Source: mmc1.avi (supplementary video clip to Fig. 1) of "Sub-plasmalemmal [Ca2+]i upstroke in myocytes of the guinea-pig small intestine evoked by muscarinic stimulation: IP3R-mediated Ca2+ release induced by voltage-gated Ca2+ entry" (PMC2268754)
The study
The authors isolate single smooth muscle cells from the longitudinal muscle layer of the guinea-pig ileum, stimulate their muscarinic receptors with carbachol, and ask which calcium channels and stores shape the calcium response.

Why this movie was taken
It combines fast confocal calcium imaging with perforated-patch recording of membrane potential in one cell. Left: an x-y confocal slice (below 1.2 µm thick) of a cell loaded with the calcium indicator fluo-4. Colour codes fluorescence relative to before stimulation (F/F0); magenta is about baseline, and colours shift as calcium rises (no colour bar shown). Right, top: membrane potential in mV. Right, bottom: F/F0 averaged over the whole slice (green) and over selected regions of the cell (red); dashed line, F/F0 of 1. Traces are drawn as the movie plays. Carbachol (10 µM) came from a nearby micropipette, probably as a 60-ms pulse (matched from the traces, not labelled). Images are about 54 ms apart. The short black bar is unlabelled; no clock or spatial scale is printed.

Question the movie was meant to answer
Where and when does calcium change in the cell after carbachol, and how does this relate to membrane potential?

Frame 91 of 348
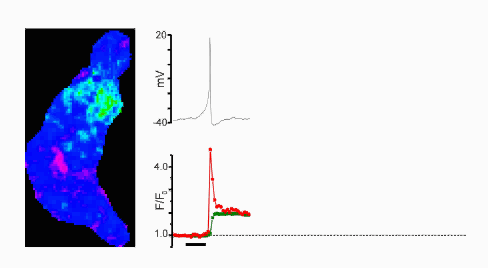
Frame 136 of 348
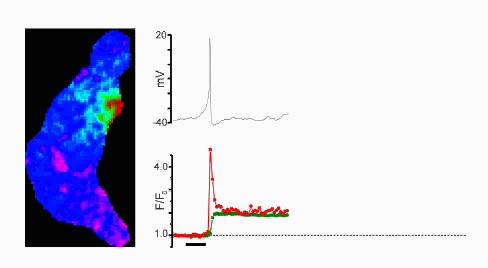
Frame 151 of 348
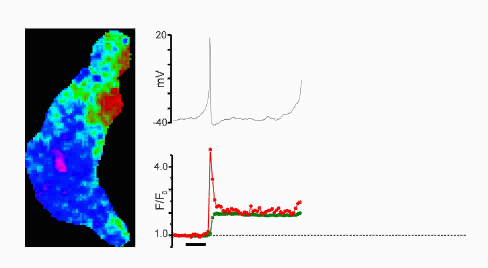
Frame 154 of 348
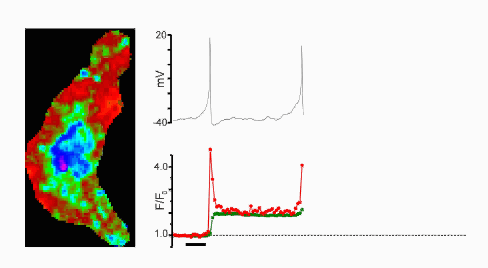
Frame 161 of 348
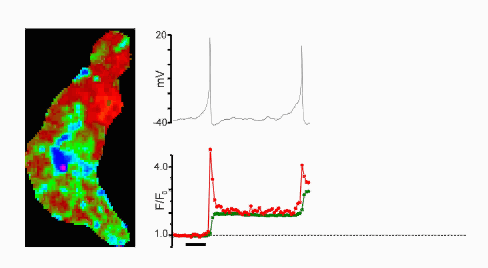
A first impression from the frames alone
Same calcium level and similar voltage, opposite fate: held near F/F0 2 early, falling steadily through 2 late. Seen: after the first spike the slice average stays just under 2 for roughly 2 s at about -37 mV. After the third spike it falls straight through 2 at a similar voltage (about -38 mV), losing roughly 0.8-0.9 F/F0 units per second. Known: pumps and exchangers respond mainly to calcium and, less, to voltage, so with unchanged supply and removal the same state should give the same net rate. Inference: a hidden variable changed between the two passes. Either receptor-driven supply (IP3 release, cation entry) was balancing removal and then ended, or removal was switched up by the long load (calmodulin-primed plasma-membrane pump, SERCA working on an emptier store, mitochondria). The cell therefore has history that voltage and cytosolic calcium alone do not capture.

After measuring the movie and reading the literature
Calcium plateau keeps a hot patch; decline doesn't
In one gut muscle cell, calcium stayed level for about two seconds after the first spike with one patch at the cell edge still hot, but later fell quickly through the same level at almost the same voltage with that patch no hotter than the rest, which suggests, without testing it, that calcium supply had stopped.

What could not be tested comes first: no drug, voltage clamp or spike without carbachol exists for this cell, so the cause is inference, and everything below is one cell.

A smooth muscle cell given a puff of carbachol fires three spikes. After the first, calcium steps up and stays; after the third it drains away. The first reader noticed that the draining cell passes the earlier level at nearly the same voltage without stopping. That is correct. The plateau slope is -0.046 F/F0 per second at -37 mV for 1.8 s; the later fall is -0.8 to -1.0 per second at -38 mV. The contrast survives six assumed dye calibrations, and mask and organelle position are stable.

The pixels add something. For the first half second or so the nucleus fills while other parts fall, but from frame 100 the main regions are flat, so the shelf is not just redistribution; only the hot core drifts slightly. Four spots lit by the first spike were chosen from frame 46 alone. Three cool within about 0.1-0.4 s. The fourth, on the upper right edge, stays hotter than every comparison patch in 34 of 34 images of the first plateau and 22 of 22 of the second, and is above the comparison range in 0 of 17 late images. A gradient that outlives its neighbours needs a continuing source.

The best reading is therefore that supply balanced removal during the plateau and later ended. Store release is the likely supply, because the authors' drug experiments in other cells point to stores and not to cation channels. A rough estimate gives this patch perhaps half or more of the needed flux.

One measurement speaks against the simple version. The decline starts, at -0.79 per second, while the patch is still hot in 9 of 10 images, so its loss does not trigger the fall. The fractional rate also climbs as calcium drops. Faster removal after the long load remains a serious contributor.

The second movie is the same cell. The patch is warm in the brief first step and cold later, but calcium never returns to the matched level. In Fig. 2A, with carbachol still present, late falls are also steep, without voltage.

Fig. 1 plots these traces and its gallery shows the patch; the text read mentions the stepwise rise but I found no matched comparison. That supply and clearance set a plateau is established. What is new is small: a matched-state comparison in one cell, with a visible marker of supply.

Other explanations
1. Removal switched up by the long load (pump, SERCA on an emptier store, mitochondria): about 30% as main cause, about 50% as contributor. For: decline begins before the patch has gone and its fractional rate rises; in mmc2 the old hot site falls up to 0.64 below the rest, as a refilling store might. Against: it does not by itself explain a standing hot patch. Untested here.
2. Why supply ends: carbachol washing away after the 60-ms puff, store depletion, or receptor or lipid run-down. Cannot be told apart. Fig. 2A (1 cell, carbachol bar present throughout, voltage not recorded, read by eye) also has an early shelf and steep late falls, so washout is not required there. Wortmannin (40 uM) was used to limit contraction; whether it was used with this patched cell is not stated, and at such doses it can limit phosphoinositide resupply (established knowledge).
3. Channel window entry as sole source: under 10%; the same voltage late gives no plateau, though inactivation is possible.
4. Redistribution faking a flat mean: under 5% after frame 100, but it contributes before about frame 90 (nucleus fills, lower end falls).
5. Dye non-linearity, bleaching, focus or movement: under 5%; the contrast survives six calibrations and the mask is still.

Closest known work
Nearest: PMC2268754 (source, opened). Same: the same traces are plotted, and sustained calcium is attributed to IP3R and RyR release. Left as new: the matched-level, matched-voltage rate comparison, and the patch hot in both plateaus but not late.
PMC7253181 (opened, passages): in HEK cells IP3-evoked global calcium is sustained by continuing release, mainly diffuse, after local puffs end. Same: a supply against clearance. Differs: local activity stops before the peak there; no spikes.
PMC12126608 (opened, passages): in arteries, channel entry triggers IP3R release; the slow persistent rise is entry-driven and unchanged by IP3R block. Differs: held depolarisation.
PMC2290354 (memory lead on delayed pump modulation in T cells): not in the open collection, untested. Memory leads on voltage-clamped toad gastric myocytes with delayed acceleration of decline were searched for and not found; they may be close precedents for rival 1.

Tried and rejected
- Loss of the hot patch as the trigger of the decline: not supported; still hot in 9 of 10 images of frames 241-264 while the slice falls.
- Selection bias: spots chosen from frame 46 only give the same result.
- Colour-decoding error: 200 jittered anchor sets keep the plateau/late contrast.
- Dye non-linearity: six calibrations keep the rate contrast.
- Redistribution: matters before about frame 90, not after frame 100.
- Movement or focus: none found.
- mmc2 as a matched pass: impossible, it ends near F/F0 2.6 at about -10 mV.
- Literature searches for history-dependent clearance in smooth muscle: no direct match.

